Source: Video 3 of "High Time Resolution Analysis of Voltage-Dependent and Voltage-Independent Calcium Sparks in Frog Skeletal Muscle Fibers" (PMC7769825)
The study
The authors enzymatically isolate intact single fibers from toe muscle (flexor digitorum brevis) of the frog Rana pipiens and image calcium sparks, brief local releases of calcium from the sarcoplasmic reticulum through ryanodine receptors. They compare fibers in normal Ringer, fibers slightly depolarized with raised potassium, and fibers in 1 mM caffeine.

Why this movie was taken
It is one of two movies cited where the authors follow individual sparks over consecutive frames. The fiber is loaded with the calcium dye Fluo-4 (brighter when calcium rises) and imaged in x-y on a high-speed line-scanning confocal microscope. The view is a single strip, 257 by 50 pixels, shown in false colour; no colour key is given, but blue is probably low signal. The treatment of this fiber is not stated. Recordings were made at 30 or 60 frames per second; the related figure used 60 (17 ms per image), but the rate here is not confirmed. Full images were about 0.21 µm per pixel; the scale of this strip is not stated.

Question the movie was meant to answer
Where and when do local calcium signals appear, and how do their position, size and brightness compare from one frame to the next?

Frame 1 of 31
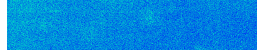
This is a resting frog muscle fiber, whose sarcoplasmic reticulum holds a calcium store behind closed ryanodine receptors. In frog muscle, these channels cluster at triads, where transverse tubules meet the reticulum at each Z-line. A tubule depolarization is sensed by the voltage sensors (dihydropyridine receptors), which open the ryanodine receptors facing them; released calcium can recruit neighbouring channels, and frog fibers also carry the RyR3-type isoform (β), thought to favour this and to sit just beside the junction (PMC2902508). When a small group opens briefly, calcium spreads about two micrometres, binds Fluo-4 and appears as a spark, which in frog fibers lasts about 8 to 17 ms (PMC13297114) as channels close and calcium diffuses, binds buffers and is pumped back by SERCA. The movie asks where such groups fire and whether one release event outlasts a frame or recurs at the same site.

At present most of the fiber is quiet, with low, grainy Fluo-4. One small patch near the middle of the strip is modestly brighter, probably a weak, out-of-focus or decaying spark, and a fainter, broader one lies toward the brighter end. A trace barely above noise hugs one long edge and could be release starting at or outside the view. The broad rise in Fluo-4 toward one end is too gradual for a spark and may reflect uneven dye or focal depth.

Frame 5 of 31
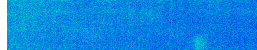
A group of ryanodine receptors near one long edge of the strip is releasing calcium, and the signal has built up frame by frame instead of peaking at once. Fluo-4 there rises from the faint trace at the edge to a distinct patch whose front advances inward.

At the stated rates, growth across four frame intervals would take roughly 65 or 130 ms, several times a whole frog spark (8 to 17 ms, PMC13297114). In the study's full-field companion movie, however, nearly every spark is gone by the next frame, so this narrow strip was probably scanned faster and the build-up may take far less time. Either way, the advance suggests continuing release: calcium from the first channels is probably recruiting neighbouring clusters. Diffusion from a source just outside the view could also push the front inward. Whole-fiber drift is unlikely, because the mid-strip patch stays in place.

That mid-strip patch fades gradually to near background, consistent with weakening or ended release followed by diffusion, buffering and SERCA uptake. A very faint spot also rises briefly between it and the new event and is gone by now, perhaps a tiny opening but close to noise. No signal links these sites, so the new release remains local.

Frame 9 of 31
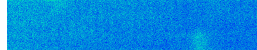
The release near the long edge is prolonged and has passed a first peak. Fluo-4 there is brightest about one or two frames after the last note. The signal then dims modestly and becomes more diffuse while its inner front keeps advancing, with its brightest part now slightly farther from the edge. Diffusion of calcium and calcium-bound dye as release weakens would dim and broaden the signal. The inward shift, and a signal still clear after another four intervals, suggest that some channels are still opening, perhaps in neighbouring clusters recruited by calcium. A source drifting through the focal plane cannot be excluded.

A second group of ryanodine receptors is probably starting to release calcium at the opposite long edge, toward the brighter end. Fluo-4 there rises faintly and builds over the last three or four frames. The quiet fiber between the two sites argues against a spreading wave and favours separate local activation.

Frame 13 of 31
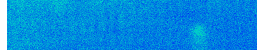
Ryanodine receptors farther from the long edge are now releasing calcium, so the first event has regained strength and moved inward rather than died away. Fluo-4 stays diffuse for about two frames, then brightens into a compact patch over the last two, leaving a dimmer tail toward the edge.

Diffusion alone would keep broadening and dimming the signal, so a brighter, displaced peak points to fresh release. Calcium from the first channels probably triggered neighbouring clusters as those nearer the edge closed. The new focus lies about 2.3 µm from the first if the full-image scale applies. The path runs straight across the strip. Resting Fluo-4 carries faint cross-striations repeating along the strip about every 2 µm on that scale, as sarcomeres would, so the fiber lies lengthwise and the path follows the triads of one sarcomere level, probably one Z-line.

The second site stays weakly active at the opposite edge, and its faint Fluo-4 signal reaches slightly farther inward. Since the two signals extend in opposite directions, a shift of the whole fiber cannot explain both. The fiber between them remains quiet.

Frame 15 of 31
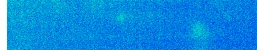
A new group of ryanodine receptors has opened near the middle of the strip, on the side away from the first event's starting edge. Fluo-4 there is indistinct from noise at the last note, faintly raised one frame later and now a compact patch, about half as wide as the first event. A brief release could straddle two frames, so this rise does not yet require prolonged opening. The quiet fiber separating it from the first event argues against a spreading calcium wave and favours independent local activation. It lies about three sarcomeres from the mid-strip site seen at the start, so it is not a repeat of that one.

The first event continues: its Fluo-4 peak is slightly dimmer and broader, its tail toward the edge is fading, and its centre has edged only a little inward. Release from the edge-side clusters has probably stopped, while some inner channels still supply calcium against diffusion and SERCA uptake. The weak second site is starting to dim. A fainter rise has appeared farther along that same edge, toward the middle of the strip, and may be one more weak release cut by the view.

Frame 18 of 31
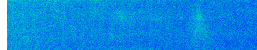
Release in the first event has advanced along the fiber's width again, so that ryanodine receptors past the strip's midline are now active. Its Fluo-4 peak shifts inward at first with some dimming, then a distinct brighter focus appears ahead of it, nearer the opposite edge, trailing a fading tail. Passive diffusion would not move the maximum forward, so clusters are probably firing in sequence, each triggered by calcium from its neighbour. The signal is now drawn out across the strip but stays narrow along it. That fits travel along one Z-line, without recruitment of adjacent sarcomeres. A source moving through the focal plane remains possible.

The mid-strip spark behaves differently. It nearly holds its brightness for one more frame, then dims and blurs in place over the next two, as expected when channels close and calcium diffuses and is buffered. It has now been visible for about five frames. At 60 frames per second that would far exceed a typical frog spark (8 to 17 ms, PMC13297114), so either its channels stayed open unusually long or the strip was scanned faster. Because that site fades while the first event keeps advancing, the two appear independent. The weak second site is now barely distinguishable from background.

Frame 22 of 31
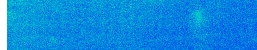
Ryanodine receptors at the leading end of the first event now sustain release almost in place. The elongated Fluo-4 signal first merges into one broad patch, then condenses about two frames later into a compact focus nearer the opposite edge, about 3 µm beyond the previous one on the full-image scale. That focus brightens to a peak one frame before the current one and then dims slightly, with little further advance. Brightening without broadening needs continuing release, probably from several clusters opening together or one reopening; a source coming into better focus could look similar. The tail toward the starting edge fades, so the earlier clusters have probably closed while calcium there is buffered and pumped back by SERCA.

This event has now lasted about 21 frame intervals, roughly three times as long as the mid-strip spark in the same recording, a comparison that holds whatever the frame rate. It still stays narrow along the strip, so neighbouring sarcomeres have not been visibly recruited.

The mid-strip spark has decayed close to background within one or two frames, with no clear reactivation there. A faint rise near the starting edge, toward the brighter end, may be another small opening, but it is close to noise.

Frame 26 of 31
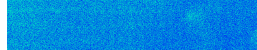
Release in the first event has weakened, then shifted sideways, along the fiber instead of across it. Fluo-4 at the focus dims over two frames as channels there probably close. The signal then widens toward the brighter end, and by the current frame its maximum lies on that side, with a fainter remnant at the old position. Diffusion would widen a fading patch evenly, so this one-sided shift suggests calcium has recruited release sites beside the original line. The new maximum lies a little under one striation period away, about 1.5 to 1.7 µm on the full-image scale, which fits recruitment at the neighbouring Z-line. The step is abrupt after a long stay at one level along the fiber, which is more like a handover between sites than gradual drift, though a tilted source moving through focus cannot be excluded.

A separate group of ryanodine receptors is probably opening at the dim end of the strip. Fluo-4 there is barely raised at first and builds over about three frames into a patch cut off by the view. The fiber between the two stays quiet, which favours independent activation, though its source may lie outside the view.

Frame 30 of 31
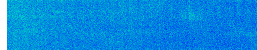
Release at the shifted focus of the first event strengthens once more and then winds down in place. Fluo-4 there peaks one frame after the last note as a compact patch, dims steadily over the next three frames and is now weaker and more diffuse. The focus holds its new position throughout, nearly one sarcomere from the old line, so the sideways step is a lasting change rather than noise, though focal drift still cannot be excluded. The brightening needs fresh release. The fade over several frames suggests that a few channels keep reopening while diffusion, buffering and SERCA uptake remove calcium. No further site is visibly recruited ahead of it or beside it, so the chain of activation has stalled here for now, about 29 frame intervals after the event was first visible.

The group at the dim end stays active for about two more frames, then its signal spreads inward and weakens without quite reaching its earlier background. That rise and fall in place resembles the mid-strip spark more than the travelling event.

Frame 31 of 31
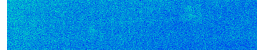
The last active ryanodine receptors of the first event have not fully shut down. Fluo-4 at the shifted focus is still raised and now forms a broader, looser patch reaching slightly nearer the edge toward which the event has been travelling. Diffusion of the remaining calcium and dye could explain the broadening. However, the patch as a whole is hardly weaker than before, so a little fresh release is likely. One noisy frame cannot separate these, and the movie ends before the event does, 30 intervals after it was first visible. Those intervals would be 0.5 s at 60 frames per second or 1 s at 30, but much less if this strip was scanned faster, as the lifetimes of its other sparks suggest.

A small group of channels may also be opening well away from it, toward the brighter end, where Fluo-4 is faintly raised over an area larger than single speckles. With no later frame, this could be the start of a spark or chance noise. The fiber between the two remains quiet, so calcium release stays local, without a visible fiber-wide wave.

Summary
In frog fibers, ryanodine receptors cluster at triads along each Z-line. When a small group opens, calcium leaves the sarcoplasmic reticulum, binds Fluo-4 and appears as a spark; closure, diffusion, buffering and SERCA uptake end it. This fiber stayed mostly quiet while several groups released calcium locally. A mid-strip patch present in frame 1 faded by about frame 5. One event, faint at a long edge in frame 1, lasted all 30 intervals. It grew to a first peak near frame 7, dimmed and rebrightened farther inward by frames 12-14, passed the midline by frame 18, peaked near frame 21, then stepped sideways by frame 26. It peaked again at frame 27, faded, and was still faintly raised at frame 31. Release recruiting neighbouring clusters probably drove it. Shorter events arose mid-strip (frames 14-20), at the dim end (from about 23, weakening after 28) and, weakly, at the opposite edge (about 6-18, with a fainter neighbour from about 13). No fiber-wide wave appeared.

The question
The movie answers this partly. Local signals arise at separate sites and different times. The mid-strip spark held its place, brightest in frames 15-16 and dimming and blurring by 18; it lay about three sarcomeres from the frame 1 patch, so it was not a repeat. The long event changed in all three properties: it moved from one edge (frames 1-9) across the midline (13-18) to near the opposite edge (20-31), alternately compact and drawn out, with repeated dimming and rebrightening. Faint cross-striations show that the fiber lies along the strip, and their period, about 2 µm at the full-image scale, suits a sarcomere. The frame rate is the main gap: 30 intervals would be 0.5 s at 60 frames per second, but full-field sparks in the companion movie nearly all vanish within one frame, so this strip was probably scanned faster. Noise, one focal plane and events cut by the view also limit the comparison. Treatment effects cannot be judged.

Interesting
First, the long event travels across the fiber along one sarcomere level, pausing at about three foci some 2 to 3 µm apart. If the full-image scale applies, it covers roughly 7 µm in 20 intervals, about 0.35 µm per frame. That is about 20 µm/s at 60 frames per second, slower than the 50-100 µm/s of cardiac waves (PMC13754233). If the mid-strip spark's six or seven frames were an ordinary 8 to 17 ms spark (PMC13297114), each frame would last 1 to 3 ms and the speed would match or exceed those waves. I am fairly sure of the movement, less of the cause; the acquisition settings, tubule staining and fast multi-plane imaging would separate recruitment from focal drift.

Second, its sideways step is about 1.5 to 2 µm, a little under one striation period, and both positions lie near striation maxima. This favours a handover to the neighbouring Z-line. Confidence is moderate to low for one event; averaging many events over a sarcomere map would test it.

Third, release sites may recur. The companion strip probably shows the same field, since its striations match best without a shift, and its strongest release lies at the position of this movie's frame 1 mid-strip patch. The faint frame 31 site also lies near a faint patch in frame 1. Confidence is low, and very low for the second. Longer recordings with site-recurrence statistics against shuffled positions, then low-dose ryanodine or tetracaine, would test for excitable sites.

